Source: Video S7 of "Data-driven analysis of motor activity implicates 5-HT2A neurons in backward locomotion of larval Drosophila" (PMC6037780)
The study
The authors classify motor activity patterns in calcium imaging of the isolated larval nervous system, look for neurons linked to those patterns, and test serotonin-related neurons and receptors in the crawling of intact larvae.

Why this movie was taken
It tests a mutant of the serotonin receptor gene 5-HT2A (allele 5-HT2A PL, described as partial loss-of-function) in a light-response assay. Freely moving larvae on an agar plate are stimulated with blue light (488 nm, 0.5 mW/mm2), an aversive stimulus, and backward peristalses are counted. The view is single-panel, through a stereoscopic microscope, and no fluorescent reporter is described for this assay. The first frame is labelled "Control" (the paper's control is a w1118 FRT stock) and the last "5-HT2A" (taken to be the homozygous mutant), so the clips appear to run one after the other. Recording was at 15 frames per second; playback speed and light-on times are not stated for this movie. Scale bar 1 mm.

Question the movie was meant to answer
How do control and 5-HT2A mutant larvae move under blue light, and does their crawling differ?

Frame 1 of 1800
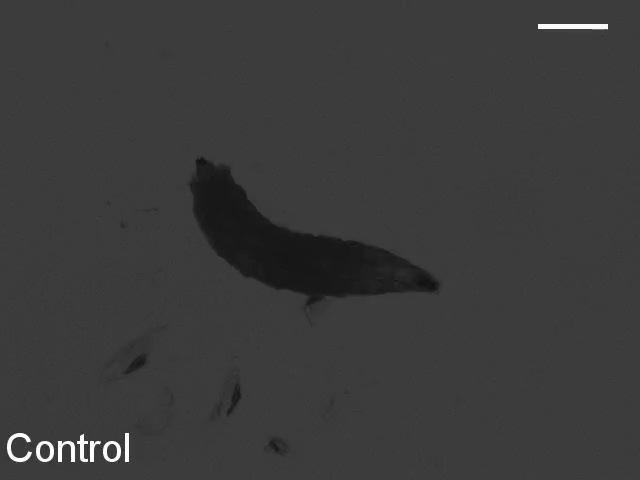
The animal is an intact control *Drosophila* larva on agar, about 4 mm long, which fits a third instar. Its tapered end, with a dark spot that is probably the mouth hooks and head skeleton, is the head. The blunt end with small projections, probably the spiracles, is the tail. Segmental body-wall muscles work against a fluid-filled body cavity, driven by motor neurons in the ventral nerve cord. In other larval work, forward crawling is a contraction wave running from tail to head, backward crawling is the reverse wave, and turning comes from one-sided contraction of anterior segments. Blue light is sensed by the larval eyes and by light-sensitive body-wall neurons, and larvae respond by pausing, turning or backing up.

The experiment asks whether serotonin acting through 5-HT2A helps select or sustain backward waves, by comparing this animal with a mutant that has reduced receptor function.

Here the larva is bent to one side, its rear half angled against a fairly straight, narrowing front. That shows asymmetric body posture, perhaps left over from a turn, but a single frame cannot show whether a wave is travelling, or which way. The field is uniformly dim, so the blue light is probably not yet on, though its timing is not given.

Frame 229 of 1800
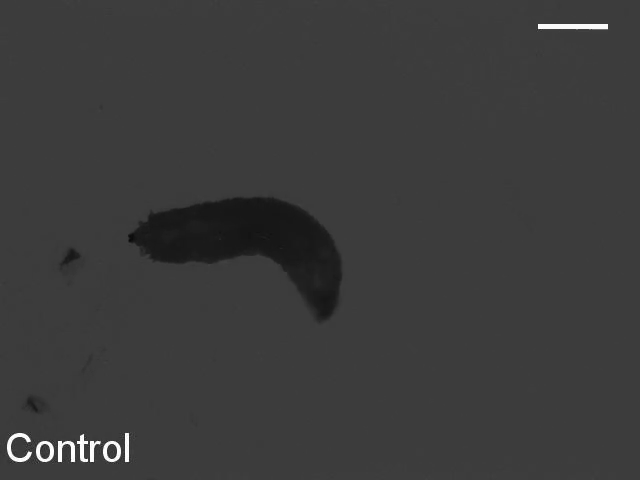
The control larva stops crawling forward, swings its head from side to side and then backs up, a switch from propulsion to reorientation and retreat. Measured against debris fixed on the agar, its tail first advances about 3.5 mm in discrete steps of roughly 0.4 to 0.5 mm, one every 15 frames or so, which fits one forward wave per step. The anterior segments then bend to one side and draw back, reach out again, and finally cross over. After the front shortens near frame 169, a narrowing seems to pass tailward along the body, and between frames 181 and 187 the tail moves back about 0.45 mm past stationary debris while the front swings sharply over. That order, head first and tail last, fits one backward peristalsis. The tail then holds its place as the bend deepens into a hook, with the tip blurred, probably from lifting or moving.

No light label shows, and the field keeps the dim level of the first frame, so this casting and retreat were probably spontaneous exploration rather than an aversive response.

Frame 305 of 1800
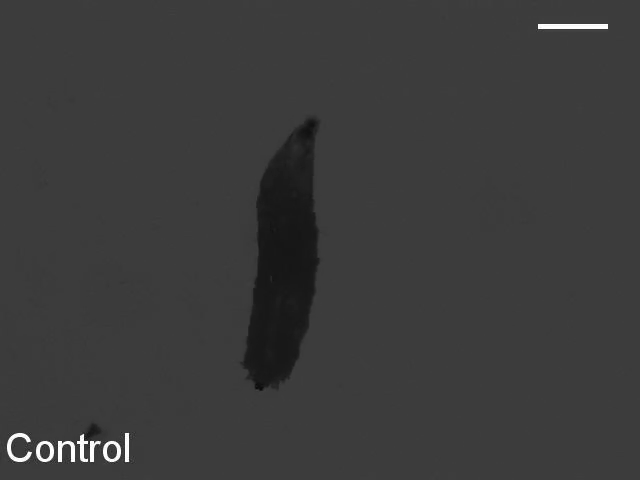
The control larva abandons its hooked posture, turns to the opposite side and resumes forward crawling on a new heading, so reorientation gives way to propulsion. Its anterior segments swing across between frames 229 and 242, as expected if muscle contraction shifts from one side to the other, while the tail stays almost fixed beside the agar debris. The head then extends forward at roughly a right angle to the rear half. From about frame 267 the tail follows, and the bend shifts tailward along the body as successive segments pass through the corner.

Relative to the debris, the head gains about 2 mm after frame 254 and the tail about 1.5 mm, with no reversal. Forward waves are probably driving this. The near-straight body ends with its front tilted slightly to one side, perhaps a small steering bend.

The earlier retreat was therefore brief. With no light label and no change in field brightness, this turn too is probably spontaneous, and it shows that casting, backing and re-heading all belong to this animal's unstimulated repertoire.

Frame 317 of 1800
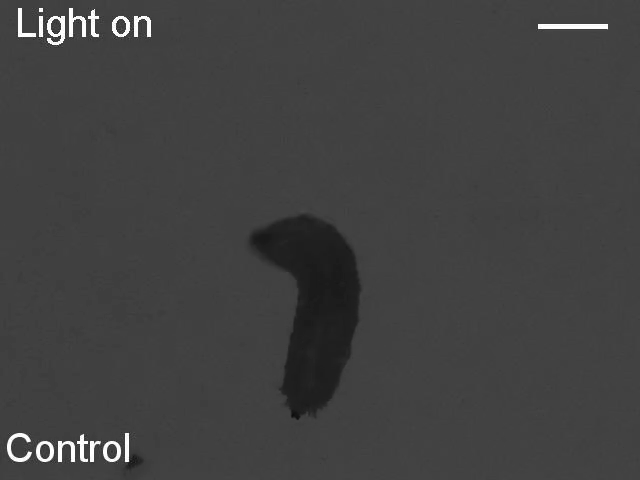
The control larva breaks off forward crawling and throws its head sharply to one side as the blue light comes on, giving the first behaviour here that can be tied to the stimulus. The body is still almost straight when the light label first shows, at frame 313, with the head tip only slightly drawn back, and the whole field then brightens within about three frames. Over that same short time the front third bends roughly at a right angle, and at 317 the bend is held. The tail stays put relative to the agar debris, so the whole-field shift is plate movement, and no backward peristalsis has occurred yet.

Such a bend needs strong one-sided contraction of anterior segments while posterior segments anchor. In other larval work, blue light acts through the larval eyes and class IV body-wall neurons, and activating either makes larvae bend (PMC7605633), so this could be the sensory response. The bend is nearly simultaneous with the brightening and the head was already drawing back, so a spontaneous cast that happened to start then remains possible.

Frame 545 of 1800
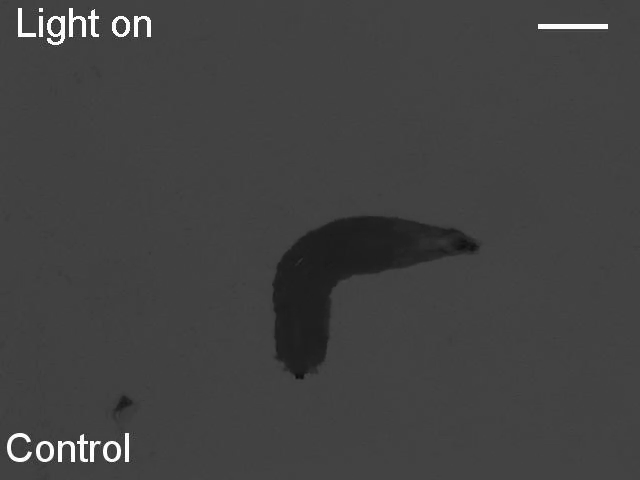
Under continued light, the control larva retreats, casts its head, and then escapes forward on a new heading. Measured against debris on the agar, its tail moves back about half a millimetre between frames 349 and 367, holds until about 430, then moves back another 0.4 mm by 457. Before each tail step a narrowing of the body travels from the middle segments to the tail, with a widening behind it, while the head stays planted and the body lengthens; the head is withdrawn only afterwards. Two backward peristalses, running head to tail, explain these steps.

Between the retreats the head swings to near straight and returns to its first side; by 469 it has crossed to the other, as one-sided anterior contraction alternates. From 507 the head reaches out along that side, gaining nearly a millimetre by 545, while the tail advances about half a millimetre. Forward waves have probably resumed, and the body is following its front around a corner.

Two retreats in the light, against one before it, suggest that light input biases motor circuits toward backing up, but this single animal also backed up unprompted, and nothing here isolates 5-HT2A's part.

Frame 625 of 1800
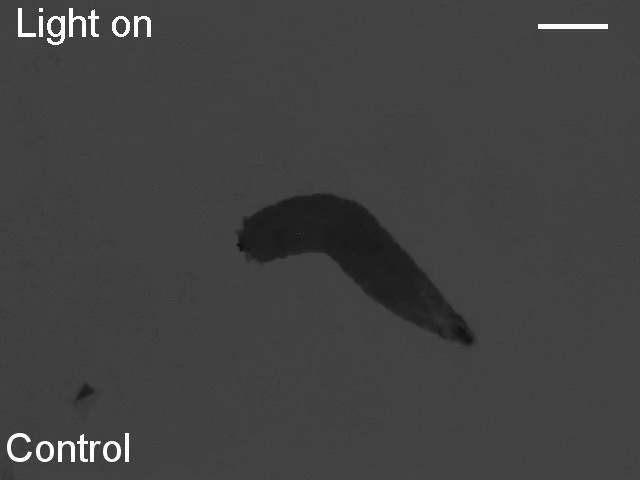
The control larva sharpens its turn and then crawls forward through it, so under continued light its motor program settles into propulsion rather than further retreat. By frame 558 the anterior segments hook more tightly to the same side while the tail barely moves, as expected if one-sided anterior contraction is added with the posterior segments anchored. This interrupts the forward run that my last note took as already under way.

From then on the head extends about 1.6 mm relative to debris and the tail advances about 1.7 mm, with no net backward step. Both move unevenly, and the head tip alternates between blunt and drawn-out, probably retraction and extension in successive forward waves, though sampling is too sparse to time them. The bend opens and shifts tailward as rear segments follow the front.

The larva now heads far from its original direction. The light therefore does not lock it into backing up; turning and crawling away remain available, possibly as escape, although uniform illumination would offer no darker goal.

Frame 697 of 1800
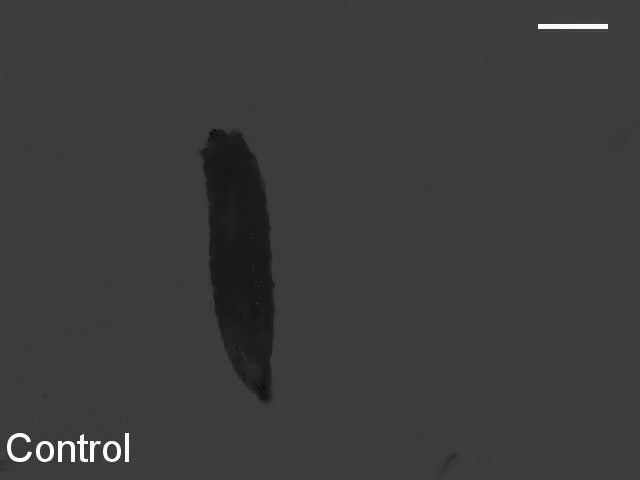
The control larva bends more tightly to the same side just after the light goes off, then unbends and crawls straight ahead. By frame 628 the label is gone and the field has dimmed while the head is still where it was; the swing follows within the next few frames, carrying the head about 1.2 mm inward by 637 while the tail scarcely moves, again as expected if one-sided anterior contraction acts against anchored posterior segments. The turn therefore follows light-off and could be an off-response, but it adds to a bend already present, so continued steering is also possible.

By frame 673 the head has advanced about 1.5 mm relative to debris, and the tail a similar distance, with no net backward step. The bend passes tailward and almost vanishes, probably under repeated forward waves. Plate repositioning then prevents measurement to frame 697.

Retreat was already absent late in the light period, so light-off did not end it.

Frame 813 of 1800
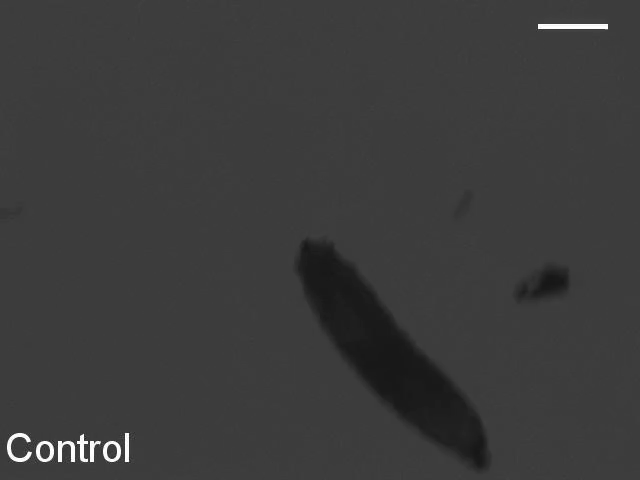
The control larva settles into a sustained forward run in the dark, steering gently rather than stopping to turn, which suggests its motor circuits are now repeating forward waves with little interruption. While the agar debris stays put through frame 794, the tail advances about 4.5 mm, more than a body length, without any backward step. After a slow start to about frame 709, it moves in regular thrusts of roughly 0.65 mm, one every 12 to 15 frames, each probably one forward peristalsis. Step size and rhythm then stay steady, so this is a settled run rather than continuing acceleration. The head leaves view from 736 to 794, hiding any casts.

The front already curves to one side at 736, and the body then follows a shallow arc. By 813 the plate has been moved, yet the larva lies obliquely along that curve, its tip bent slightly back the other way. Weak one-sided contraction superimposed on forward waves could produce this.

The run is faster than this larva's crawling before the light, mostly through longer strides. Faster, retreat-free crawling after light-off fits recovery from an aversive stimulus, although forward crawling had resumed before the light ended, so simple continuation is equally plausible.

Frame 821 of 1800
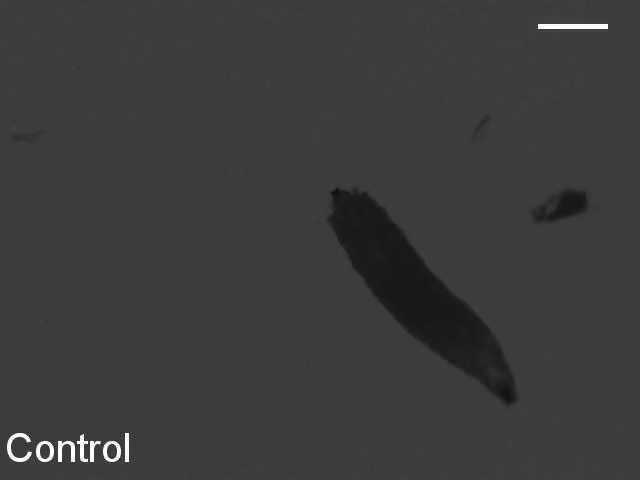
The control larva takes another forward step in the dark, and the sampling here is fine enough to show part of one stride rather than only its net result. Corrected for a plate shift using the agar debris, the tail and head both move forward by about 0.2 to 0.3 mm by frame 816, and the front segments thin into a paler, drawn-out tip. The head then holds while the tail gains roughly another 0.1 mm, leaving the body slightly shorter.

In other larval work, a forward stride begins with the tail, gut and head moving together, a "visceral piston", before the body-wall wave runs tail to head. The paired advance fits that phase, and the tail's later gain suggests posterior contraction against an anchored front, although the travelling wave and gut are not resolved. The front keeps its mild sideways bend, so steering probably continues alongside propulsion. No retreat or head cast occurs, which supports the sustained forward run.

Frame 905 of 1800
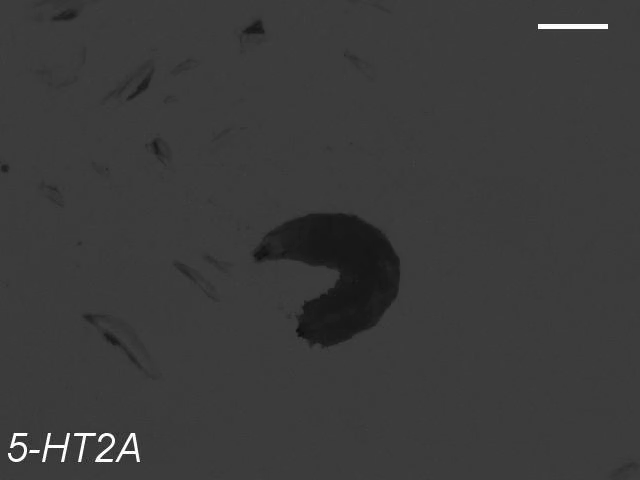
The control larva keeps its forward motor program running to the end of its clip. Measured against agar debris, head and tail each gain about 2.9 mm from frame 821 to 891. The tail advances in separate thrusts of roughly half a millimetre about every 15 frames, with no backward step, as repeated tail-to-head waves would produce. The head tip tilts to one side by 849 and 863, then back by 877, as if weak one-sided contraction alternates between anterior segments without interrupting propulsion. Its retreats therefore do not recur during the recovery.

By frame 905 the clip has changed to a different animal, the 5-HT2A mutant, bent into a C with its tapered head curled round toward the spiracle-bearing tail. The bend reaches the middle segments, so sustained one-sided contraction is possible despite reduced receptor function. No light label is showing, so this is probably pre-stimulus posture, perhaps a turn in progress or an effect of handling. The control also began bent, so one still posture says nothing yet about a mutant defect.

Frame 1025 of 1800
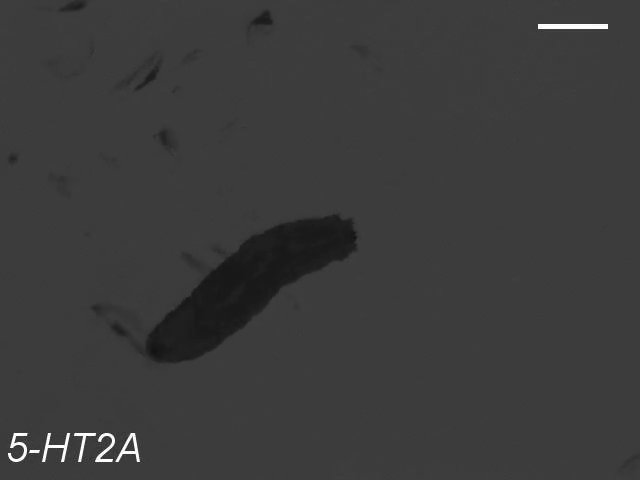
The 5-HT2A mutant crawls forward out of its C-shaped bend, so its curled posture now looks like a turn in progress rather than a fixed pose or motor defect. Relative to the agar debris, the head advances about 2 mm while the tail travels almost 3 mm around the arc. The bend moves tailward as rear segments follow the front around the corner, as expected from successive forward waves, though none is resolved.

Progress is uneven. Between frames 945 and 965 the tail nearly stops while the front bends further toward the inside of the turn and the head becomes blunt, probably one-sided anterior contraction with posterior segments anchored. The head then draws out again and propulsion resumes, leaving a nearly straight body by frame 1025.

No backward step occurs before the labelled light. Reduced receptor function therefore leaves turning and forward crawling available in this animal, but the light response has yet to be tested.

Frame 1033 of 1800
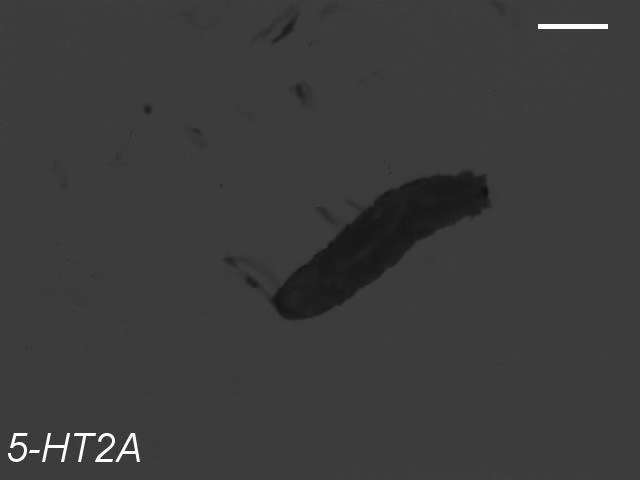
The 5-HT2A mutant makes almost no net progress over these few frames, so its forward run has briefly slowed or is between strides. The plate has been repositioned, which carries animal and agar debris together. With that shift removed, the head gains at most about 0.1 to 0.2 mm and the tail less than 0.1 mm. There is no backward step or head cast.

The small head gain comes with a rounder front whose dark tip turns paler inside, perhaps because the head skeleton is moving or the tip is pressing against the agar. The rear margins look slightly more scalloped, which could mark the start of posterior contraction, but no travelling wave can be followed. In other larval work, forward strides are separated by short quiescent phases, so a halt this brief needs no motor defect to explain it. No light label has appeared, so this still belongs to the mutant's baseline.

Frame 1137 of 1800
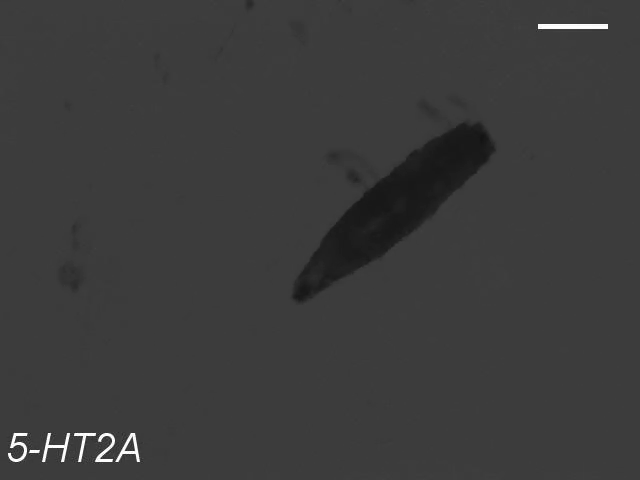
The 5-HT2A mutant resumes forward crawling and straightens onto a slightly turned heading, so its brief halt was a pause between strides rather than a loss of propulsion. Corrected for plate movement using the agar debris, the head gains about 1.8 mm and the tail about 1.6 mm.

The blunt front first draws out by about 0.6 mm while the tail barely moves, as expected if a forward wave reaching the anterior segments pushes the head out. The tail then follows in four separate steps, a small one near frame 1060 and three of roughly 0.5 mm near 1081, 1114 and 1135, probably one per stride, and the rear bend disappears as posterior segments follow the front. Between steps the tail stalls, and after the second it slips back by less than 0.2 mm, but the head does not retreat, so posterior segments re-lengthening after contraction is likelier than a backward peristalsis.

The stride interval, around 25 frames, is longer than the 15 or so of the control before its light, so this animal's forward rhythm is already slower at baseline. No light label has appeared, and the baseline stays free of clear retreats.

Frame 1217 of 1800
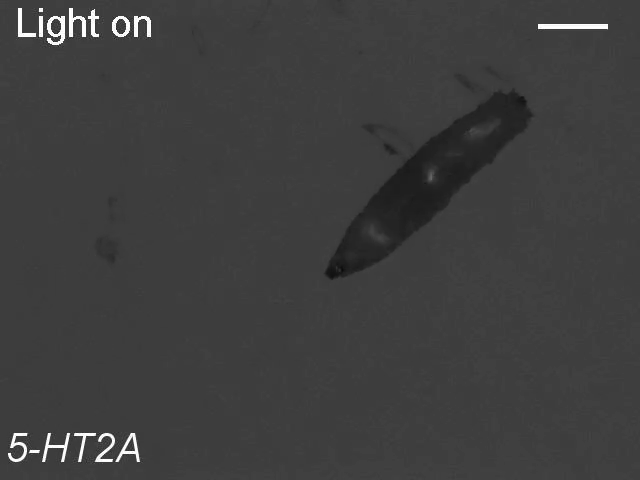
The 5-HT2A mutant halts its forward run and samples the agar with its head, so just before the light its motor output shifts from propulsion to head casting. Relative to the agar debris, the tail stays within about 0.2 mm. The front first blunts, then extends by about half a millimetre toward one side at frame 1164. By 1177 it swings nearly a millimetre to the other side, reaching out further at 1190 before easing back. One-sided contraction probably alternates between anterior segments while posterior segments anchor. Reduced receptor function therefore leaves casting available too, as a spontaneous behaviour here.

By 1217 the light label is on and the body is nearly straight, with both ends almost where they began. The head was already returning by 1204, so its realignment need not be a light response. The control bent sharply at light onset; this animal has not yet done so, but one view so close to onset cannot establish a weaker response. The new bright patches are probably light reflected from the cuticle, not neural activity.

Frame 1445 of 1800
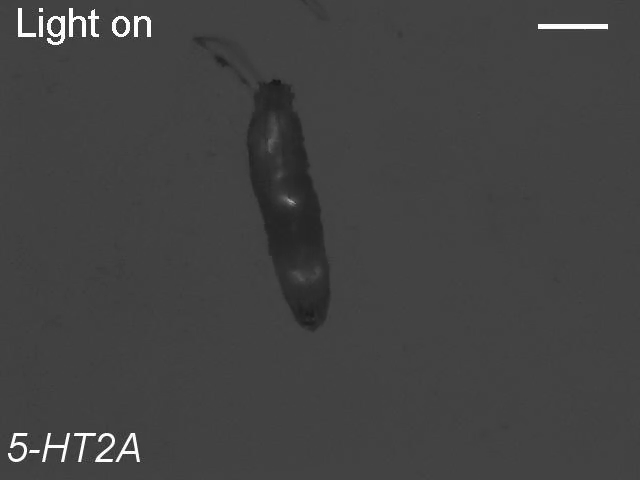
Under continued light, the 5-HT2A mutant first stops with its head stretched forward, then turns sharply and crawls along its new heading, so its response here is a pause and reorientation rather than clear retreat. The body stays nearly straight for about 33 frames after the light comes on; the head then draws back and, by frame 1255, the front third bends past a right angle, as expected from strong one-sided anterior contraction. The mutant can therefore make a bend like the control's, but later after onset. The control's almost immediate bend may have been a coincident cast, so the delay is weak evidence of a slower response.

Relative to agar debris, the tail shifts back about 0.2 mm between 1228 and 1234, during the pause, with the head planted and the body lengthening. It holds from 1255 to 1293, while the head reaches out roughly 0.7 mm. The shift is about half the size of the control's steps and no clear head-to-tail wave accompanies it, so it could be posterior segments re-lengthening or one weak backward peristalsis. The head then swings partway back, and the tail advances slowly before gaining about 0.8 and 0.6 mm by 1407 and 1445. The bend passes tailward and disappears, probably under forward waves.

Over a similar time in light, the control backed up twice by about half a millimetre. Fewer retreats here would fit 5-HT2A promoting backward waves, but one animal per genotype cannot establish that.

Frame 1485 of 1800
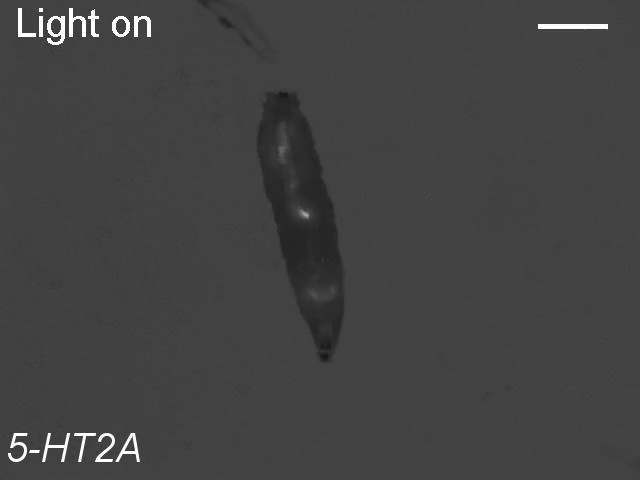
The 5-HT2A mutant keeps crawling straight ahead under continued light, and parts of its forward peristalsis now show at both ends of the body. Corrected for plate movement using the agar debris, the head gains about 1 mm and the tail about 0.7 mm, without a backward step or head cast.

The head advances in pulses. The blunt front draws out by about 0.45 mm by frame 1458, nearly stalls until 1478 as it broadens again, then extends by roughly 0.4 mm by 1485. Meanwhile, the tail tip draws in between broad, scalloped shoulders from 1465 to 1478, probably as posterior segments shorten, and the narrow terminal region reappears as the head thrusts out. Posterior shortening before head extension fits a tail-to-head wave, though its passage through the middle segments is not resolved.

Forward propulsion therefore continues under light with reduced receptor function. The control also settled into forward crawling late in its light period, so this stretch alone does not distinguish the genotypes.

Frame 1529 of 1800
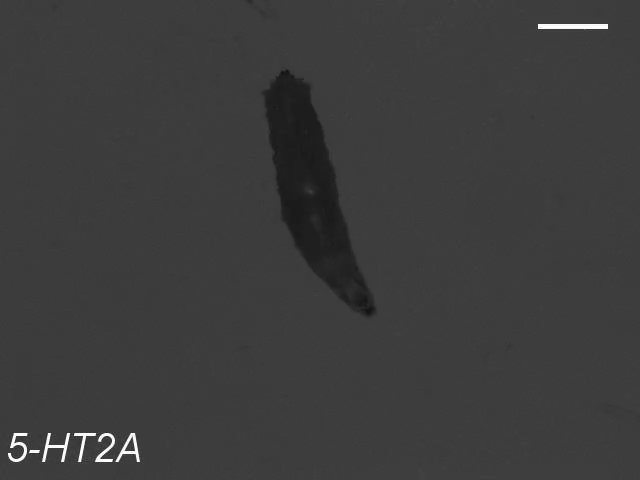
The 5-HT2A mutant interrupts its straight run to steer, then begins to move forward again on the new heading. Relative to agar debris, the head draws back and blunts by about 0.25 mm by frame 1500 while the tail holds. By 1507 the front bends sideways and the tip ends roughly 0.6 mm to one side, probably from one-sided anterior contraction against anchored posterior segments. The head then reaches out and the bend softens. From 1514 to 1529 the tail gains about 0.2 to 0.3 mm as its tip draws in between broad shoulders, which suggests a forward wave starting.

The light label disappears by 1525, after the bend, so light-off did not trigger this turn. The field is still fully bright at that frame and dims by 1528, with only a faint bright patch left on the body, which supports reflection rather than neural activity.

The head withdrawal is not a retreat, because the tail never backs up. Across a light period about as long as the control's, this mutant shows at most one small, uncertain retreat against two, which is suggestive but still one animal each.

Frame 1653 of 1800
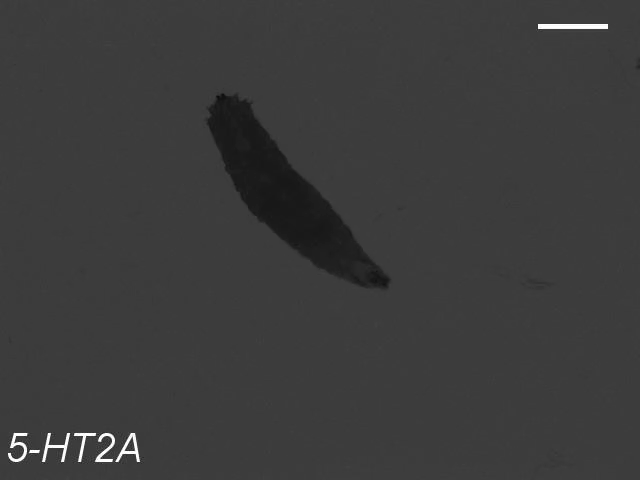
The 5-HT2A mutant keeps crawling forward after the light goes off, and its body follows its head through a gentle turn. Between frames 1570 and 1653 the head gains about 1.6 mm and the tail about 1.7 mm relative to agar debris, with no backward step or large head cast. The bend passes from the front third into the middle of the body as segments follow the earlier turn. The tail moves in separate thrusts of roughly half a millimetre, about 20 to 27 frames apart, and the head alternates between drawn-out and blunt, as successive forward waves would extend and then retract the anterior segments.

The mutant shows no clear off-response. Its pace, about 0.02 mm per frame, is close to its own baseline, whereas the control ran roughly twice as fast after light-off. The control's strides were longer as well as more frequent. That could reflect weaker post-stimulus arousal, but the mutant also had the slower rhythm before any light and is still steering, so a lasting difference between these two animals explains much of the gap.

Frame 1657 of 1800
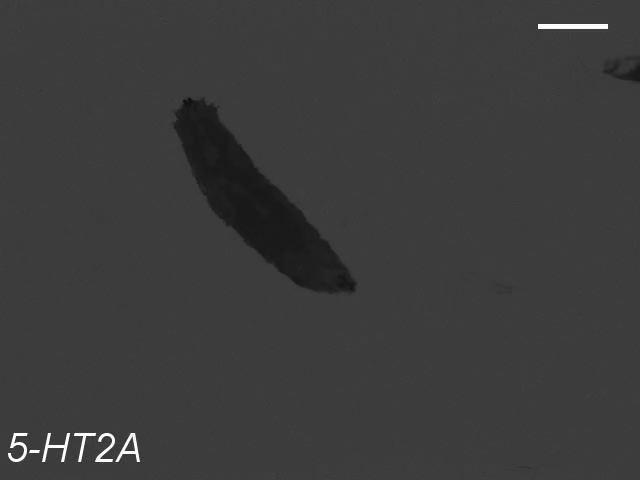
The 5-HT2A mutant makes almost no net progress over these few frames, as it is probably between the thrust phases of its forward strides. The plate has been moved about half a millimetre. Against the agar debris, head and tail each shift forward by less than 0.1 mm, close to measurement error, and body length is unchanged. The front nevertheless fills out into a blunter shape, and the pale zone behind the dark head skeleton shrinks. Anterior segments may be shortening as a forward wave reaches them, or body fluid may be widening them, but no travelling wave can be followed. The gentle mid-body bend persists, with no backward step or head cast, so this brief pause says nothing about a mutant defect.

